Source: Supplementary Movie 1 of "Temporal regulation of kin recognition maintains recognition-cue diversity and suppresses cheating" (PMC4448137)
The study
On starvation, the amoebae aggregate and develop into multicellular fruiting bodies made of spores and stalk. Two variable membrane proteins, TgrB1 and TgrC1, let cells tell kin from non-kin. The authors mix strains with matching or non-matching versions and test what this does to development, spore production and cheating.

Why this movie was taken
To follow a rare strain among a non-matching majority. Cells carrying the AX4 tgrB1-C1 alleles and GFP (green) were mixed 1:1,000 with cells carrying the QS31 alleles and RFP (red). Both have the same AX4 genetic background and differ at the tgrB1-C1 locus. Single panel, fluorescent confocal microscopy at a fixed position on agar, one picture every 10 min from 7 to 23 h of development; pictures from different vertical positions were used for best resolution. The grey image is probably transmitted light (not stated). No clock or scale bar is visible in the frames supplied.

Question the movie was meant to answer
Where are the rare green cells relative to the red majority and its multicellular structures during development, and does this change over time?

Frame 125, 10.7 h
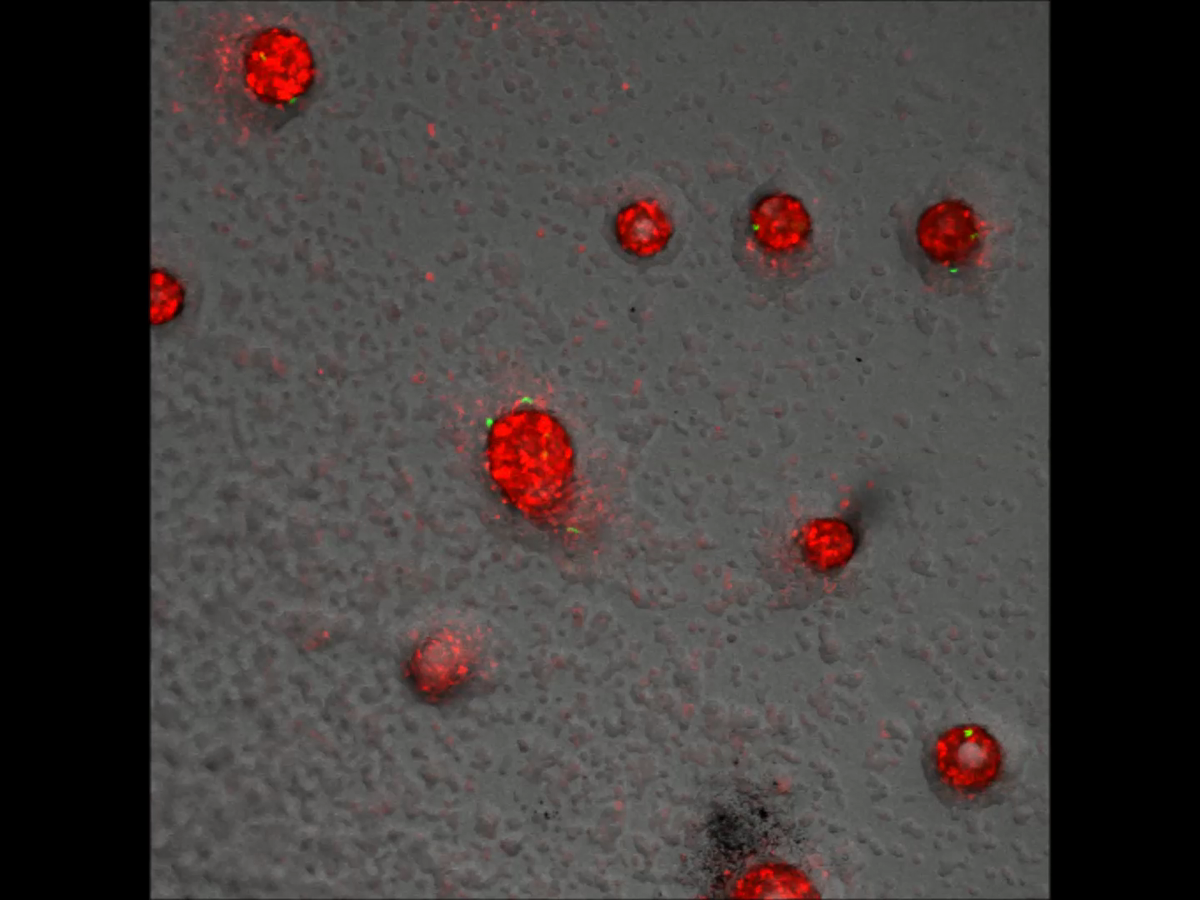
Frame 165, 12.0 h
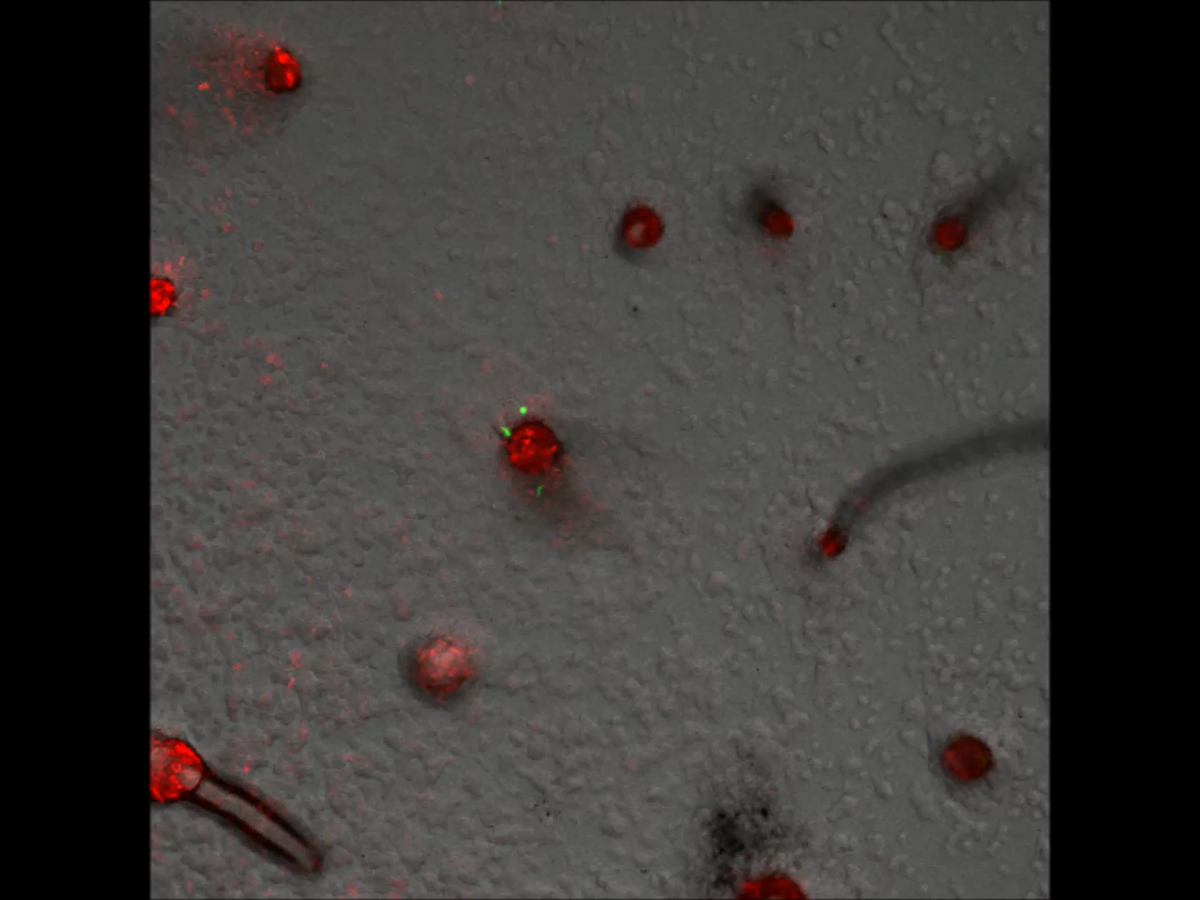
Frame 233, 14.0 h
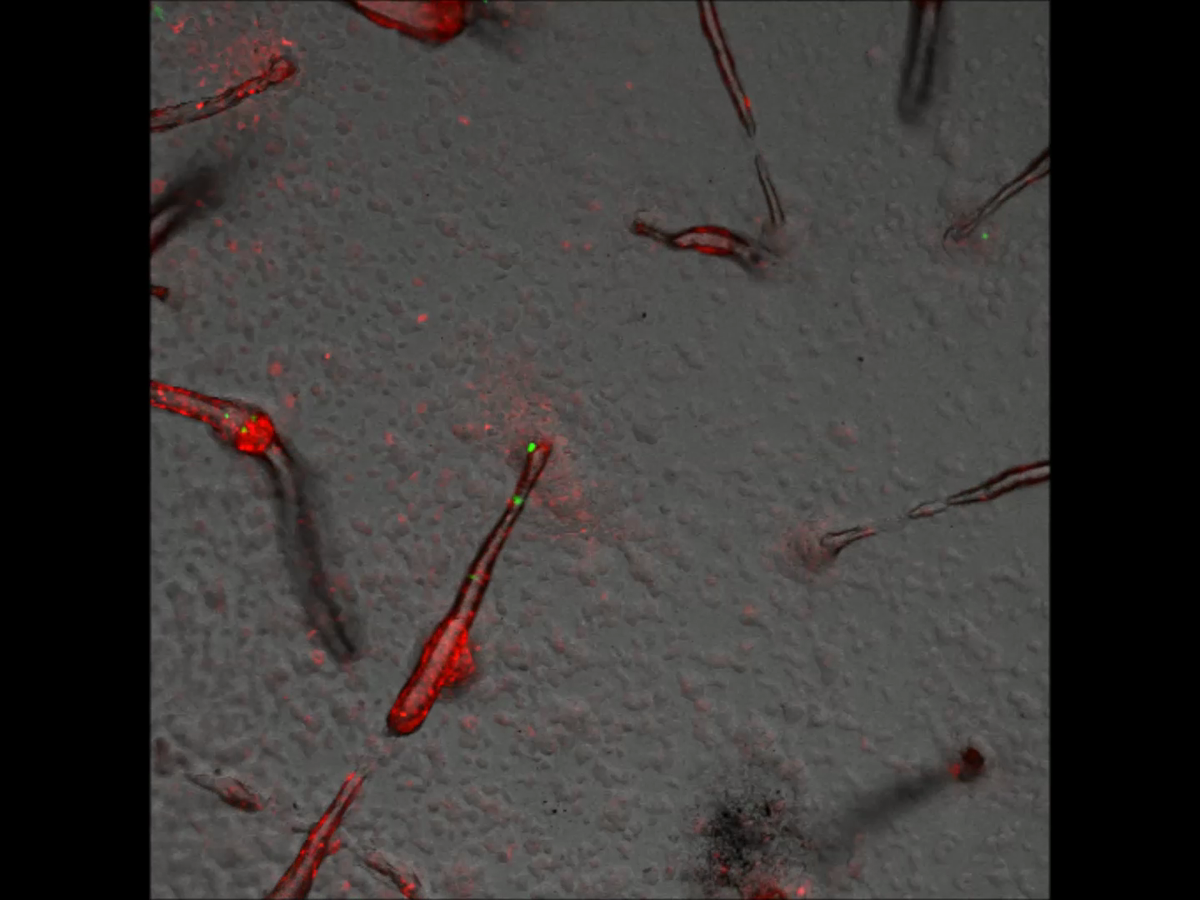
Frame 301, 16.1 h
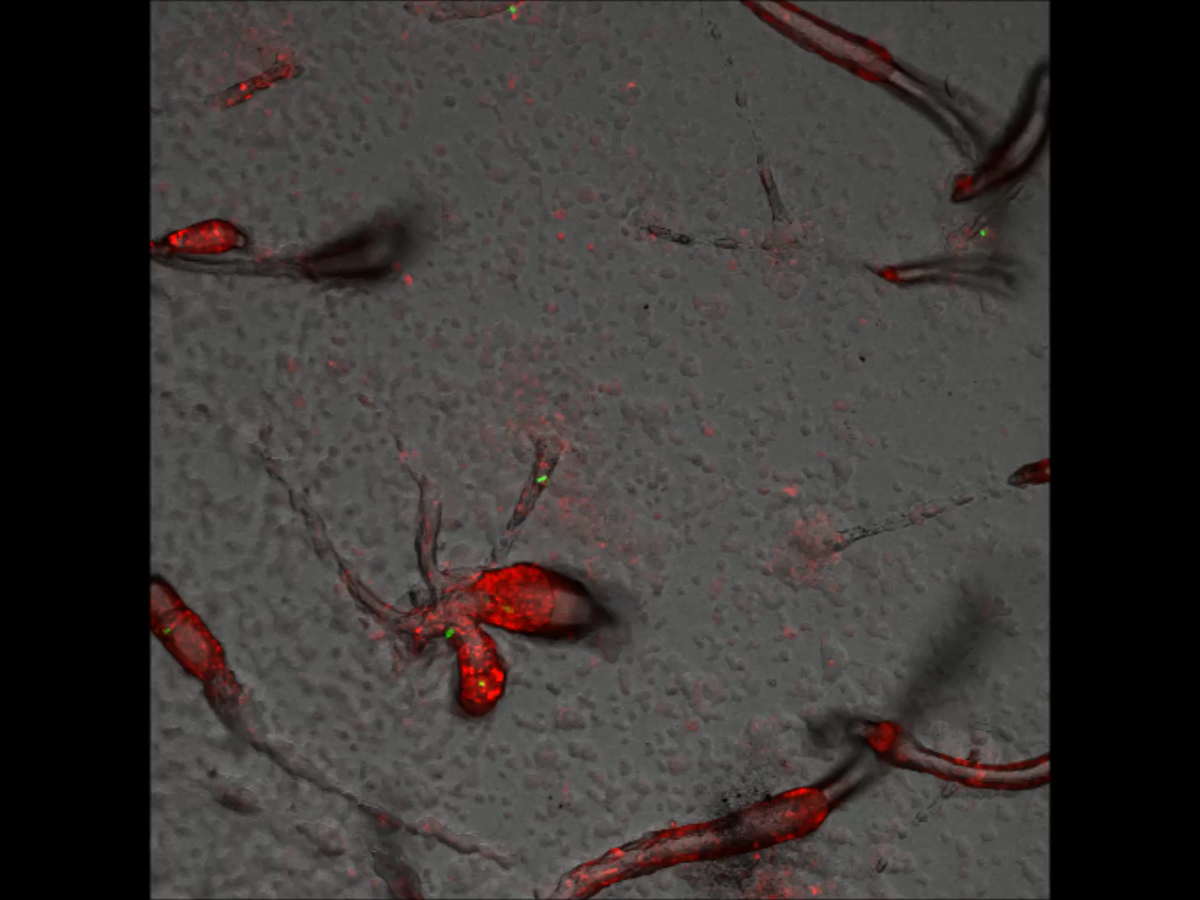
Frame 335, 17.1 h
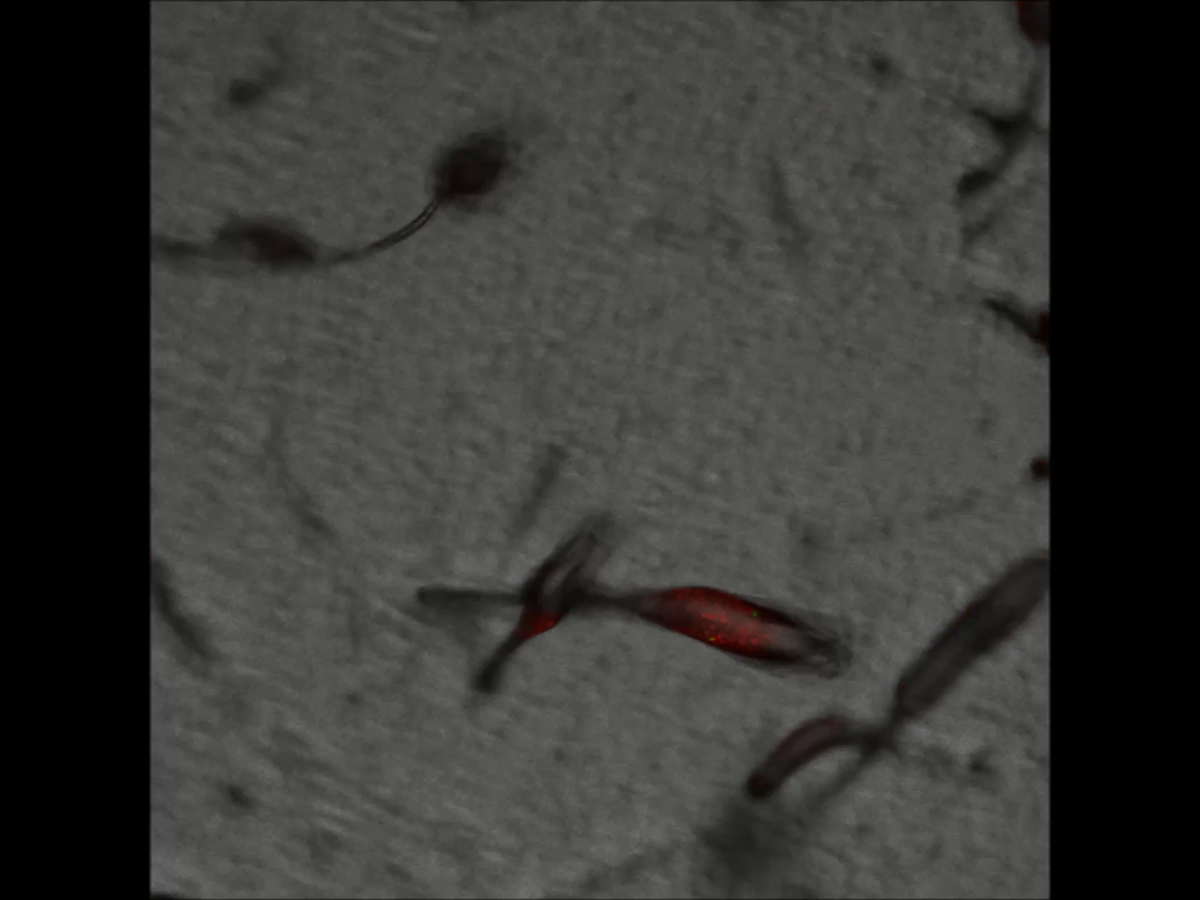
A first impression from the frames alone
Three multicellular bodies converge on the site of one mound that had not made a tip. Seen: the central finger lies down across this mound by about 13.7 h, the slug from the left reaches the same place by about 14.4 h, and another from that side arrives by about 15.4 h. Two bodies then leave it. Known: aggregation-stage cells and tips can signal with cAMP, and slugs can respond to diffusible cues. Inference: the late mound, or the body formed from it, may attract slugs and act as a collecting point. Chance collisions, or simple stopping on contact, could give the same picture. Other slugs also cross near the lower and upper right margins with no obvious late mound there, which weakens a site-specific explanation.

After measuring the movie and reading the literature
Slugs pile up and merge at one mound
Three moving slime-mould bodies met at one slow mound and left as two; one of the three merely fell across it and two other slugs passed by, so a single movie cannot tell attraction from chance meetings that stick.

The deciding tests cannot be run here. There is one movie and one such mound, no signal reporter and no manipulation. What follows is what that one case shows.

In a crowded field of developing amoebae, one small mound stays round and fingerless until 13.5 h, while the 7 others well inside the picture send up fingers. Three of the five bodies I followed around it then reach its site; two do not.

The first arrival is the finger of the central mound. It swings from north-east through north to south-south-west in the air and drops across the mound at about 13.6 h, its front already far beyond. It soon parts: the front leaves the picture and the rear stays at the mound as a blunt stub. This body fell on the mound; it did not steer to it.

The second, from the left, starts 46-49 degrees off course, turns within about 165 px, and joins at 14.3 h. The third is aimed within 8-17 degrees on its approach, but its raised tip passes over the mass. By 15.9 h two bodies leave, and the mound is gone. The mound and stub must have gone into them; whether the third slug merged too is not shown. I first took a green cell to mark transfer from the second slug, but other sources of that cell are as close or closer, so I withdraw it.

Two passers-by stay about 210 and 160 px away, and slugs meet at three other places without a late mound. These speak against a mound that draws slugs from afar. Other numbers speak against pure chance: rotating the observed paths brings the second and third slugs this close in only 5.4% and 2.2% of rotations, and only 1.6-7.6% of random points have three visitors. Both figures are inflated because the site was chosen after the event.

My judgement is chance contact, sticking and a growing target (about 60%), with short-range attraction to the joined mass the main rival (about 25%). Cause is untested.

The authors picture this junction in Fig. 3c without comment and show that slugs can merge. Slug collisions are mentioned in PMC6478855.

A side note: both green clumps near the Fig. 3c arrow still lie on the agar at about 16.5 h, one near the old mound base and one at the junction (links across 10 min gaps inferred). These two may not have rejoined, though other green cells did travel.

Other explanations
1. Short-range attraction (under about 165 px) to the joined mass, by cAMP or another cue. About 25%. For: L's turn and the rotation result for L and T; slugs are described as chemotactic to cAMP (PMC12088058). Against: L's tip was in the air and came down during the turn, so projection may explain part of it; B passed at about 160 px, at the edge of that range; T's tip overshot. Only 2 bodies bear on it.

2. Long-range attraction by the untipped mound itself. About 5%. For: T's small error from about 310 px. Against: C fell, A and B passed, L began 46-49 deg off; T came after the mound had been joined.

3. Common outside cue (light, trails, surface). About 5%. For: L and T come from the same side and follow similar paths. Against: slugs leave in several directions.

4. Overlap at different heights without merging. About 5% for the scene as a whole. Mound and C's stub vanish into what leaves. For T's merging it stays open: its tip is plainly above the plane at frames 274-286 and the two outgoing bodies could be T and the rest.

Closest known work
Nearest: PMC6478855 (opened): cAMP waves in slugs; migrating slugs were seen to collide and their waves to interact and sometimes synchronise. Same: slug collisions. Differs: no untipped mound and no heading analysis in the passages read.

PMC3783435 (opened): dhkD-null mobile mounds move seemingly at random, often collide and fuse about half the time. Same: random meeting and fusion of multicellular bodies. Differs: mutant moving mounds.

PMC4448137 (source): slugs can merge despite mismatch; merging was promoted by reassembled agar and light.

PMC12088058 (opened): slugs described as chemotactic to cAMP and phototactic; no slug-mound steering in the passages read.

PMC6345914 (opened): cAMP oscillations in mounds fade as slugs migrate; cAMP injected near a slug; no slug-to-mound steering in the passages read.

PMC4627915 (opened): no match for merge, fuse, encounter or collide. PMC12711200 (opened): tip as organiser.

Left as new: one case of a still, untipped mound holding the rear of a finger that fell on it and then receiving two more slugs.

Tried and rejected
Cell transfer from L to the larger outgoing body: claimed at first, withdrawn after checking the linking distances. Red intensity as cell mass: rejected, focus and overlap change it. Drift by registration: mostly below about 2.5 px per step, but it fails where bodies enter the test window. Identity of the two outgoing bodies: not separable at 10 min spacing. Fate after frame 334: lost at the focus switch. Random-path, random-site and rotation tests: rough only, hand-read paths and a site chosen after the event. All 8 literature searches gave no direct report of slugs attracted to a mound in the titles and openings returned; the search covers open papers only.

